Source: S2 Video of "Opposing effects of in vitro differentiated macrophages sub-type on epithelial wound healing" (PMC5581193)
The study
The authors grow primary human small airway epithelial cells (SAEC) at an air-liquid interface on collagen-coated transwell membranes for more than 4 weeks, until they form a differentiated epithelium. They scratch the layer with a plastic pipette tip, follow the response, and test what different macrophage types do to it.

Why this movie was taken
It is part of the basic description of the scratch model and concerns the collagen coating under the cells. The paper says the coating was damaged at the lower scratch border. No macrophages are mentioned for this movie. Single panel, greyscale, apparently phase contrast, from a Cell-IQ live imager; images are stitched from a grid, so tile seams can show. The printed label says 10 µL tip, although the methods describe a 200 µL tip. Printed clock from 0 h to about 70.8 h, 388 frames, so roughly 11 min per frame if evenly spaced. Scale bar 200 pixels; size in µm not given.

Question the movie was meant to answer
How do the cells at each border of the scratch behave over time, and does damage to the collagen coating make any difference?

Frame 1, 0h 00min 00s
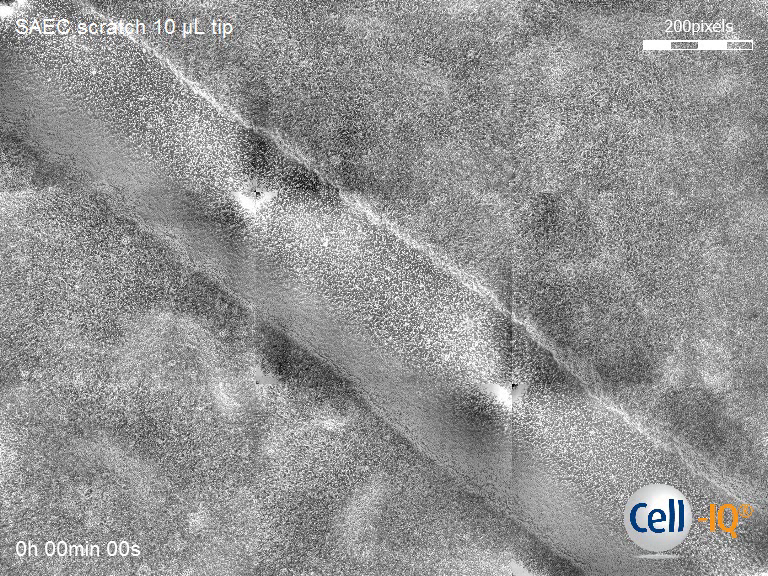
The small airway epithelium here is a differentiated sheet. After weeks at an air-liquid interface, such cultures typically contain basal progenitors anchored to matrix beneath secretory and ciliated cells, all held together by apical junctions that make the sheet a barrier. The pipette tip has just cut a lane through it, leaving two facing borders of cells that have lost neighbours on one side.

In other epithelia, border cells respond by loosening their polarity, extending lamellipodia and gripping collagen through integrins, while followers stay attached and are pulled along as a sheet. The scratch tests whether that works equally well where the collagen is damaged, reportedly at the lower border.

At time zero neither border shows protrusions or advance. Both sides still carry dense, fine-textured epithelium, with individual cells unresolved. The upper border is a bright ridge, probably cells heaped or lifted by the tip. The lane floor is not uniform: it is coarsely speckled on the upper side, plausibly the porous membrane showing through, and smooth along the lower border. That smooth strip may be the disturbed coating, but residual material or a focus difference could look similar, so one frame cannot settle it. The two borders therefore start out facing visibly different ground.

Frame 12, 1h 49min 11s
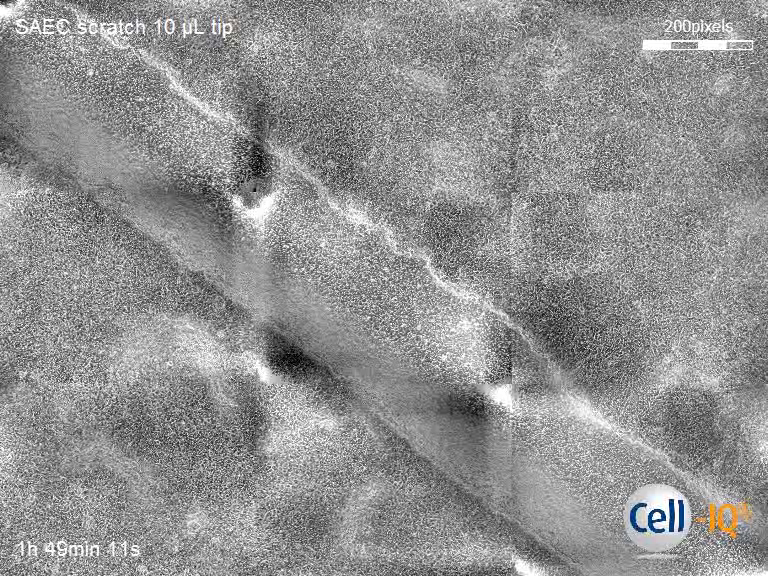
The upper border has begun to move into the wound, while the lower border has not. The advance is small and uneven: the bright margin, nearly straight after the cut, has become scalloped and bows into the lane along its middle stretch, while fixed specks on the lane floor stay put, so this is not stage drift. The shift is clear by about 45 minutes and continues only modestly afterwards.

That uneven front would fit groups of border cells spreading onto the floor at different rates while junctions hold the margin together. Migration need not be the whole cause: a margin heaped or lifted by the tip could also relax and flatten forward this early. No individual lamellipodia are resolved to decide between them.

The lower border remains straight and in place beside the smooth strip. This agrees with poorer grip on damaged collagen, but a slower start or tip injury to those cells could give the same early asymmetry.

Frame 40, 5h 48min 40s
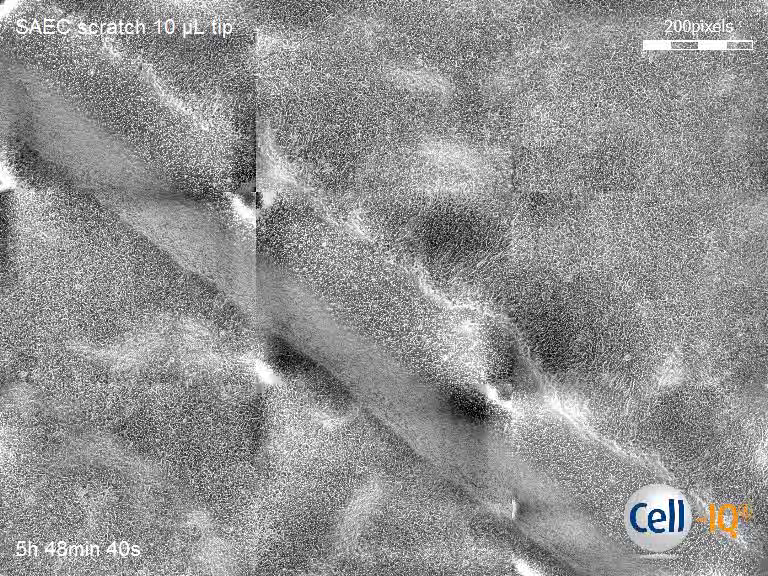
The upper sheet now seems to be moving as tissue rather than only relaxing at its rim. Behind its margin, the even, fine-grained texture has given way to streaks pointing roughly toward the wound. They emerge around 3 hours and later extend well back from the edge. This probably reflects cells elongating and aligning as border cells pull on followers through intact junctions, as in other migrating epithelia, although single cells are still unresolved.

The margin keeps creeping unevenly across the speckled floor, covering only a small part of the lane. Its sharp bright ridge becomes broken and diffuse, as expected if heaped or rounded border cells flatten and spread. Flattening alone would not explain streaking so far behind, so active migration is now the better reading.

The lower border remains straight and essentially in place, with no comparable streaking behind it. A merely slower start is becoming less likely, but poor grip on damaged collagen and tip injury remain inseparable here.

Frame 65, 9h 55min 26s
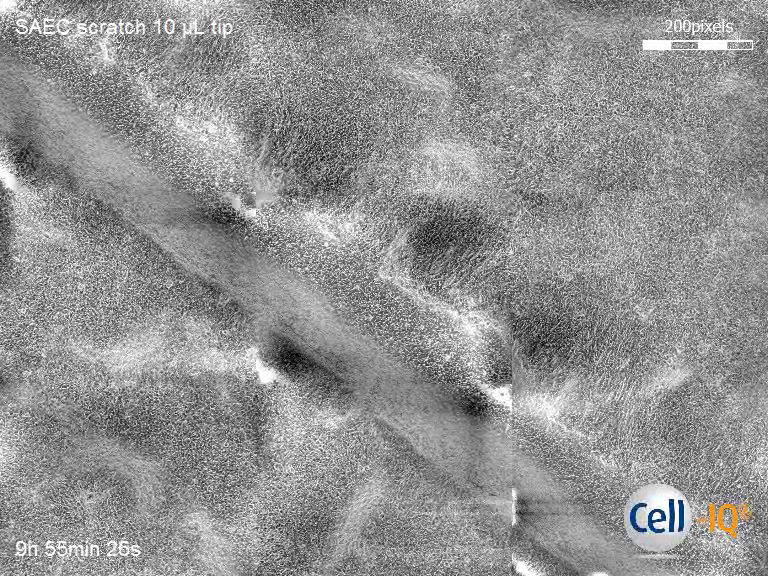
The upper sheet keeps migrating, and more of its tissue is being recruited. The streaked texture is coarser and reaches farther back from the wound, still pointing roughly into it. That outward spread fits traction passing from row to row through intact junctions, so followers probably elongate and join in rather than being passively stretched, though single cells remain unresolved.

The front advances gradually, without a burst, and the speckled floor ahead of it narrows. Its bright ridge is now fragmented, with blunt bulges in the middle and little rim left farther along, consistent with border cells thinning and some stretches moving faster. Brightness changes at the tile seams are not evidence of this.

The lower border remains in place after almost ten hours, making a simple delay still less likely. The upper front has not reached the smooth strip. Whether it slows there will help separate a poor substrate from injury to the lower border's own cells.

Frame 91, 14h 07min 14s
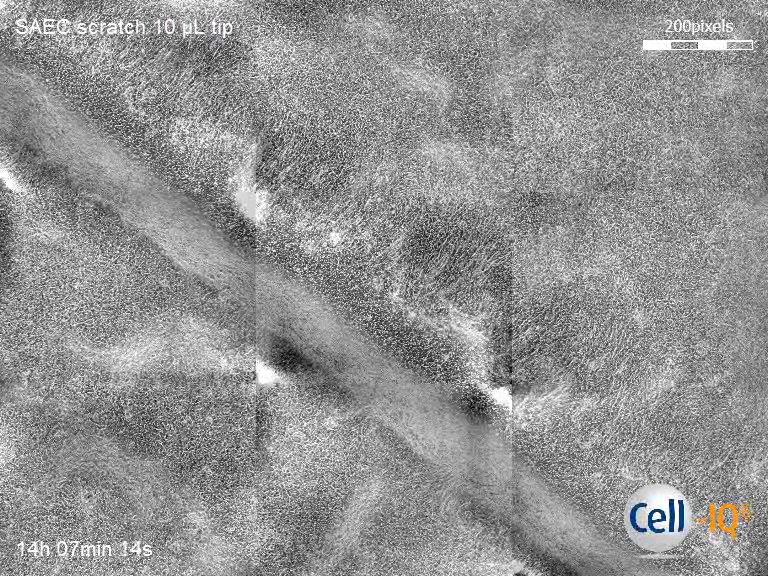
The upper sheet keeps advancing as connected tissue at a steady pace. The pattern of the speckled floor disappears progressively beneath it, and the boundary of undisturbed floor moves by roughly an eighth of the floor's width over these four hours. The sheet has now crossed a little over half of that floor, though it is uneven along the wound. The rim breaks into diffuse patches, probably because heaped border cells are spreading and thinning. A small bright body near the front could be a rounded or extruding cell, or debris; its fate is unclear.

Behind the margin, the streaks become more distinct along more of the border and still point roughly into the wound. More followers have probably elongated along the direction of pull. The displacement is largest at the rim and falls off quickly behind it, as expected if followers are held back by junctions and basal adhesions, though neither is visible here.

The lower border softens in places but makes no convincing advance. A speckled gap still separates the upper front from the smooth strip, so the substrate question remains untested.

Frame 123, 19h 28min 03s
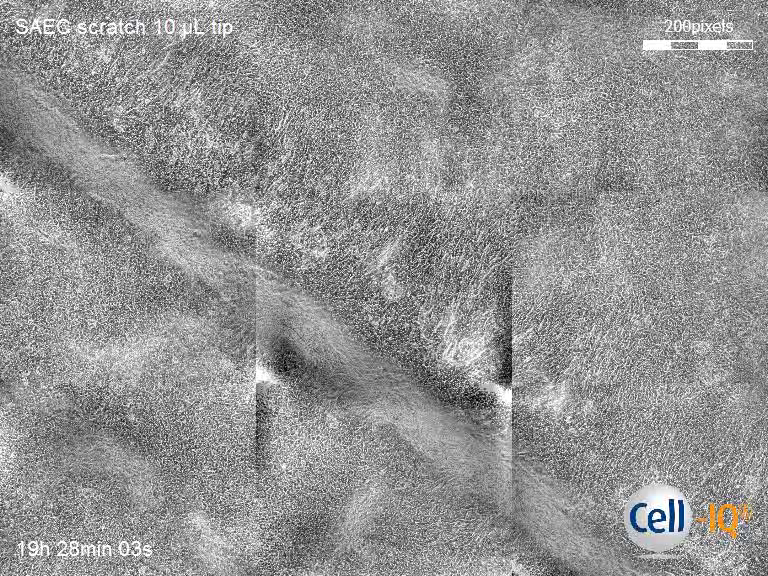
The upper sheet has probably crossed most of the speckled floor and begun to act on the smooth strip. Its bright rim dissolves into grainy patches that drift toward the wound, and streaked texture now grades into the speckle with no clear step. This would fit border cells flattening until they give little phase contrast, so the true front can no longer be placed exactly. The small bright body also drifts that way and ends as a faint ring, which looks more like a cell carried by the sheet than fixed debris.

From roughly 17 to 18.5 hours, fine wavy lines appear on the strip, which had been nearly featureless, and its upper-side edge becomes irregular. They could be collagen wrinkled by the pull of arriving cells, or thin cells spreading over it; a focus change could add to them.

The lower border still makes no convincing advance. Contact with the strip is therefore probably starting from the upper side, but whether it slows that sheet is not yet clear.

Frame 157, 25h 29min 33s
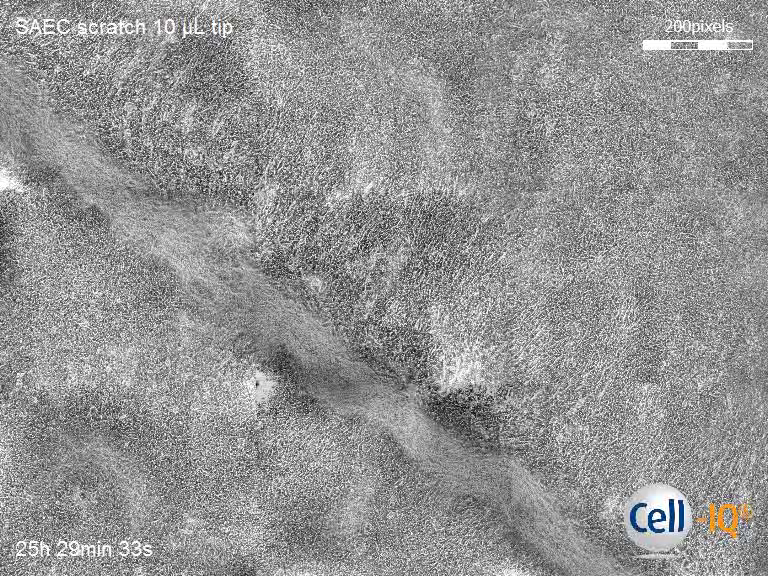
The upper sheet is still pushing toward the lower border, but it slows as it meets the smooth strip. Tissue just behind the front keeps its earlier pace until about 22 hours, then moves into the wound at roughly a third of that rate, while a dark speck beside the lower border stays fixed. Part of the motion now runs along the strip, toward one end of the wound. This fits cells losing efficient grip or meeting resistance and being deflected along the edge, although crowding or declining wound signals could also slow them.

The strip no longer has nearly parallel sides. It pinches in the middle as its upper-side edge bows inward, while farther along, fibrous texture spreads back toward the upper sheet. Its fine wavy lines persist and strengthen, making a passing focus change a weaker explanation. Cell traction may be wrinkling loosened collagen, but thin elongated cells within the strip could look similar.

The lower border still makes no convincing advance, so the narrowing comes mainly from the upper side. The wound remains open, and slowing at the strip modestly favours a substrate effect without excluding injury to the lower cells.

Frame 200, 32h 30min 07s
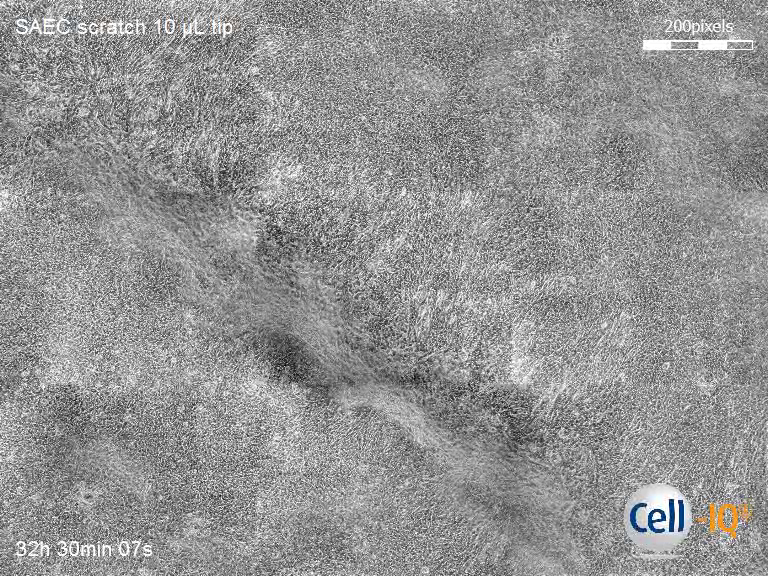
The epithelium now appears to be spreading onto the smooth strip after a pause at its edge. Until nearly 29 hours the strip changes little; by 30 hours, coarse, cobbled texture spreads inward from the upper-side edge and then obscures much of the strip toward both ends of the wound. Upper-sheet cells are probably spreading over it, though wrinkled matrix alone could look similar. From about 28.5 hours, material along the strip also slides lengthwise, reversing its earlier sideways drift, while tissue behind the lower border does not. Cells turning along the edge, or loosened collagen being dragged by them, could do this. The strip therefore seems to slow migration more than block it, which tempers the earlier substrate reading.

Within the upper sheet, a bright elongated patch forms by about 27.5 hours and disperses after 30, possibly clustered cells spreading back into the layer. Shading also evens out across the field, so some lost contrast may be optical.

The lower border is no longer quite still. In the middle it bulges slightly into the strip, by only about a twentieth of the original gap, and the displacement fades with distance behind the edge. Its cells may be starting to crawl or may be pulled through the strip. Closure still looks mainly one-sided and is not demonstrably complete.

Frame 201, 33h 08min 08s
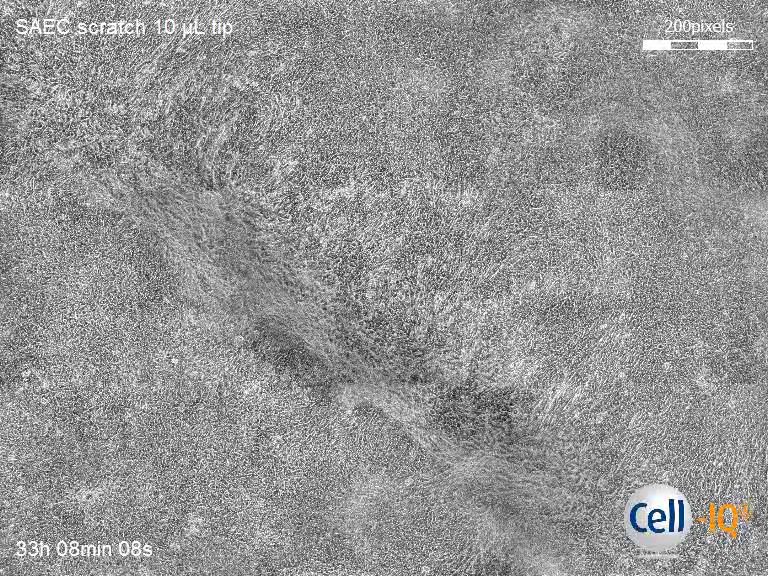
The epithelium makes no clear further advance in these 38 minutes. The dark patch at the lower border and the narrow middle of the strip keep their places, so closure remains mainly one-sided; the lower border's contribution is no more than the shallow bulge that still dents the strip in the middle.

The strip is again readable along more of its length, as a band of fine fibres running mostly parallel to the wound. My earlier suggestion that cells had covered much of it toward both ends was therefore too strong. Contrast changes across the whole field, so refocusing probably explains part of the difference. The fibres could be loosened collagen drawn into alignment by traction, or thin cells stretched along the strip.

Near one end of the wound, streaks in the upper sheet now look curved and converge on the strip's edge. This may be cells reorienting around a local pulling or anchoring point, but it needs to persist before it counts as more than a change in focus.

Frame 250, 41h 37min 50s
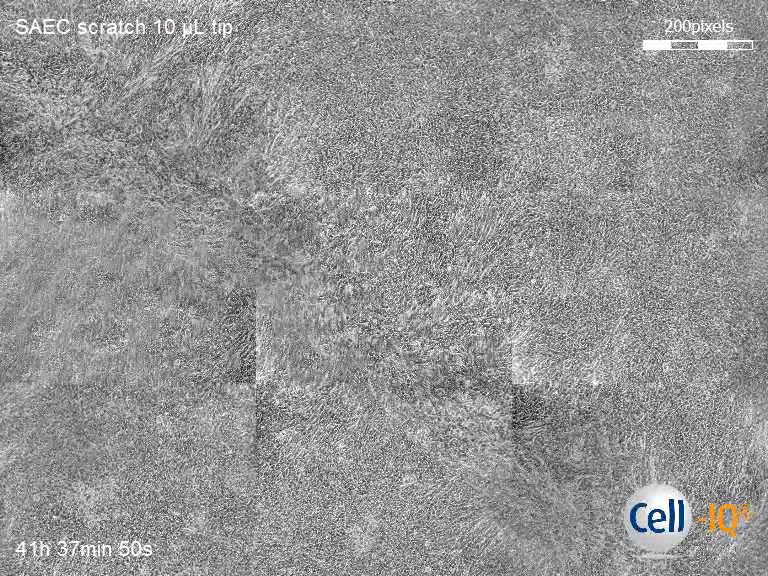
The epithelium now bridges the wound along most of its visible length, making closure the main event of this interval. The strip is still a continuous fibrous band at 34 hours, breaks into short remnants by about 35.5, and is mostly replaced by coarse, cobbled texture after 37. This order fits upper-sheet cells crossing at several points and then joining up, probably while compacting or covering loosened collagen. The damaged ground therefore seems to have delayed migration rather than stopped it, although a thin gap could hide where stitching and contrast fail at the end.

The curved streaks near one end of the wound persist and spread, so reorientation of the upper sheet there now looks real.

Streaks pointing toward the wound also strengthen behind the former lower border, clearly by 35 to 37 hours, as the strip disappears. The lower rows creep a little farther toward the wound, reaching about a twentieth of the original gap in total, while tissue deeper in that sheet hardly moves. Lower cells may be stretched by new junctions with the arriving sheet, or may be crawling slowly; the movie does not separate these. Their late response weakens the idea that they were permanently disabled by the tip.

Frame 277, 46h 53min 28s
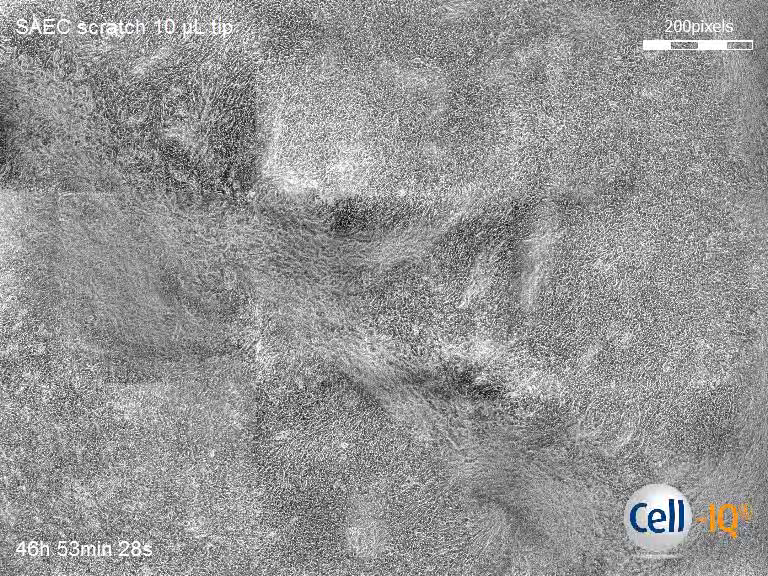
The closed epithelium mostly holds together and settles until about 45.5 hours, then its appearance changes abruptly. No bare floor reopens, and a coarse-textured junction zone persists along the former wound. Alignment toward the wound fades within the junction zone, whereas farther back in the upper sheet the streaks stay almost as strong as before closure. Cells may be rearranging first where the two sides meet, while the tissue behind keeps its stretched form; there is no sign of a general release of tension, although differing focus between tiles limits the comparison.

By 46.9 hours, broad curved bands of aligned texture run along the former wound and branch into the upper sheet, with a swirl on the lower side. Cells may be reorienting, or the joined sheet may be buckling under tension over a loosened base. However, these bands appear within about 80 minutes after hours of slow change, together with field-wide contrast shifts. Refocusing, or mucus or fluid moved over the surface, is therefore at least as likely. Only persistence would show remodelling; active migration by the lower cells remains undemonstrated.

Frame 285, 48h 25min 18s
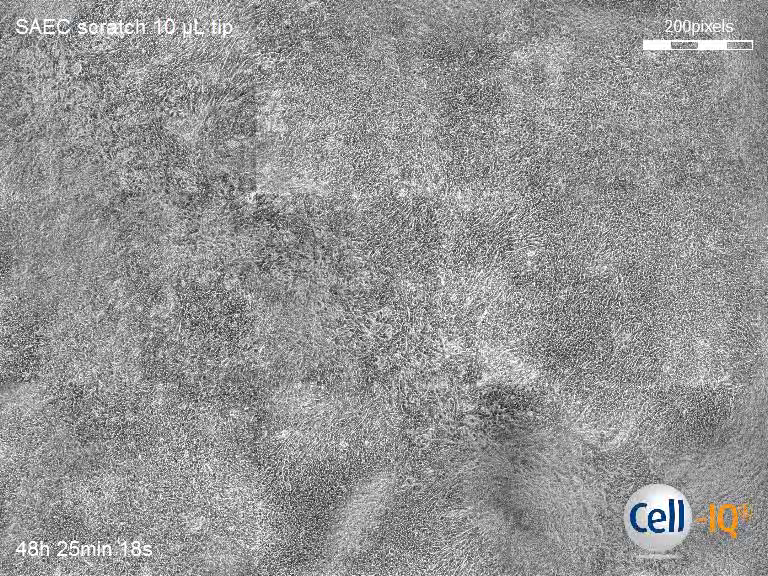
The closed epithelium stays continuous, and the sweeping bands noted last time prove transient. They change shape within about three minutes, fade by 47.7 hours, partly return five minutes later and are largely gone by 48.4. Cells in a joined sheet are unlikely to realign and reverse that fast over such distances, so I drop remodelling or tension-driven buckling as the likely cause of those bands. Mucus or fluid shifting over the surface, perhaps moved by cilia, would fit, as would tile-by-tile refocusing; cilia and mucus are not resolved here.

What stays is coarse, cobbled tissue along the middle of the former wound, grading into finer grain on both sides, with no bare floor reopening. This probably marks repaired epithelium still uneven in thickness or packing, perhaps over disturbed collagen. A fan of streaks beside the former lower border also outlasts the bands, so some local cell alignment or folding there may be real. It shows no net advance, and lower-border migration remains undemonstrated.

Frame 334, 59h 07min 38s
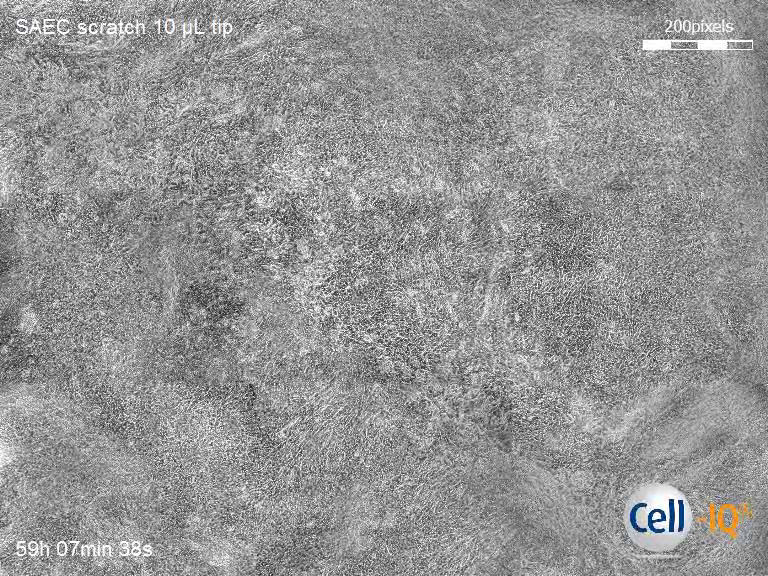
The epithelium stays closed for these ten and a half hours, so the repair is holding mechanically; no bare floor reopens and neither side advances clearly. Coarse, cobbled tissue still marks the middle of the former wound. It blends into its surroundings at 57.6 and 59.1 hours but is sharply set off in between, near 58.4 hours, so no lasting evening-out of cell packing or height can be claimed. Shifting surface material or differing tile focus could produce such swings.

Tissue beside the former lower border stays oriented toward the wound throughout, as strongly as just after closure, while alignment behind the former upper border slowly declines. This would fit lower cells remaining stretched where they joined the other sheet while tension eases on the upper side, although surface bands may contribute. The dark hollow beside the streaks comes and goes between nearby frames, more like overlying material or focus than a fold in the cells.

Broad bands elsewhere still come and go, but one curved band near an end of the wound recurs in place from about 50 hours onward. A shallow fold in loosely anchored tissue could explain it, as could trapped mucus. Active migration by the lower cells remains undemonstrated.

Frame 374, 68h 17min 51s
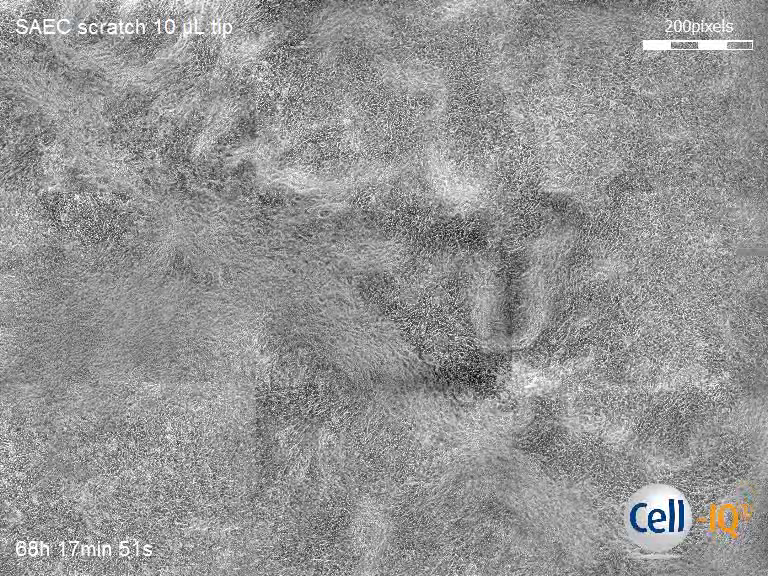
The epithelium stays closed, and the most obvious change over these nine hours is probably in a layer lying on it. A broad smooth band sweeps diagonally over the former wound by about 60.7 hours, narrows by 62, then widens until it hides most of the junction zone by 65. By 66.5 hours coarse, cobbled repair tissue is back in its earlier place, only to be veiled again by 68.3. Its return in place favours mucus or fluid shifting across the surface; secretory and ciliated cells could supply and stir it, though neither is resolved, and refocusing may contribute. The fine pattern of the cobbles has changed, however, more than that of distant unwounded tissue, so cells in the repair zone may also be rearranging slowly beneath the veil. The U-shaped figure straddles a tile seam, so I do not read it as a fold.

The curved band near one end of the wound lasts until about 66.5 hours, then breaks up, weakening the idea of a stable fold. Streaks beside the former lower border remain. They show no clear advance, and active migration by the lower cells remains undemonstrated.

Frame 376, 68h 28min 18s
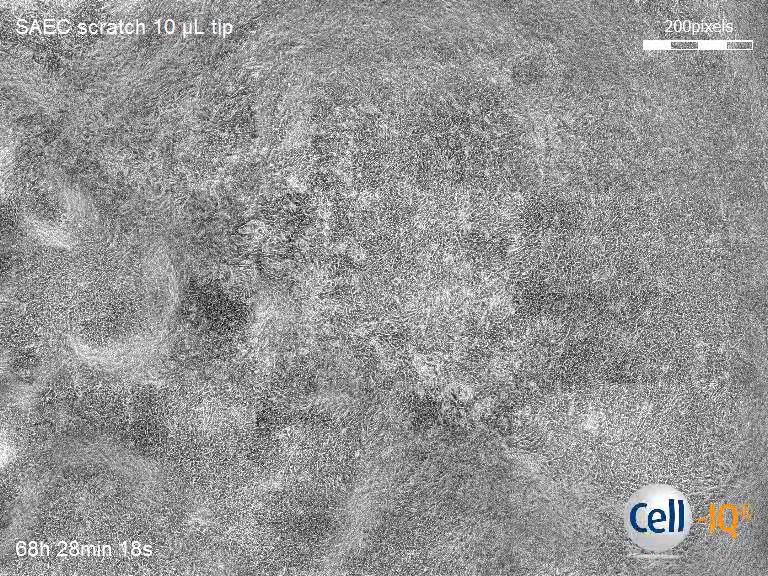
The closed epithelium does not visibly change over these ten minutes, while the layer that probably lies on it is rearranged. The smooth veil first clears from tissue near one end of the former wound and shrinks to a diagonal band. About five minutes later that band is gone, exposing grainy, cobbled tissue across the middle with no bare floor, and new curved patches have appeared near that same end. A small cluster of rounded bodies beside the former lower border keeps its place throughout, so the cells stay put while the veil shifts over them.

A change this broad and fast is not plausible for cells bound by junctions. Mucus or fluid stirred by beating cilia could do it: in other airway cultures cilia move mucus far faster than cells crawl. Neither is resolved here, sampling is too sparse to give a flow direction, and tile refocusing may contribute. Neither former border advances, so the migration question is unchanged.

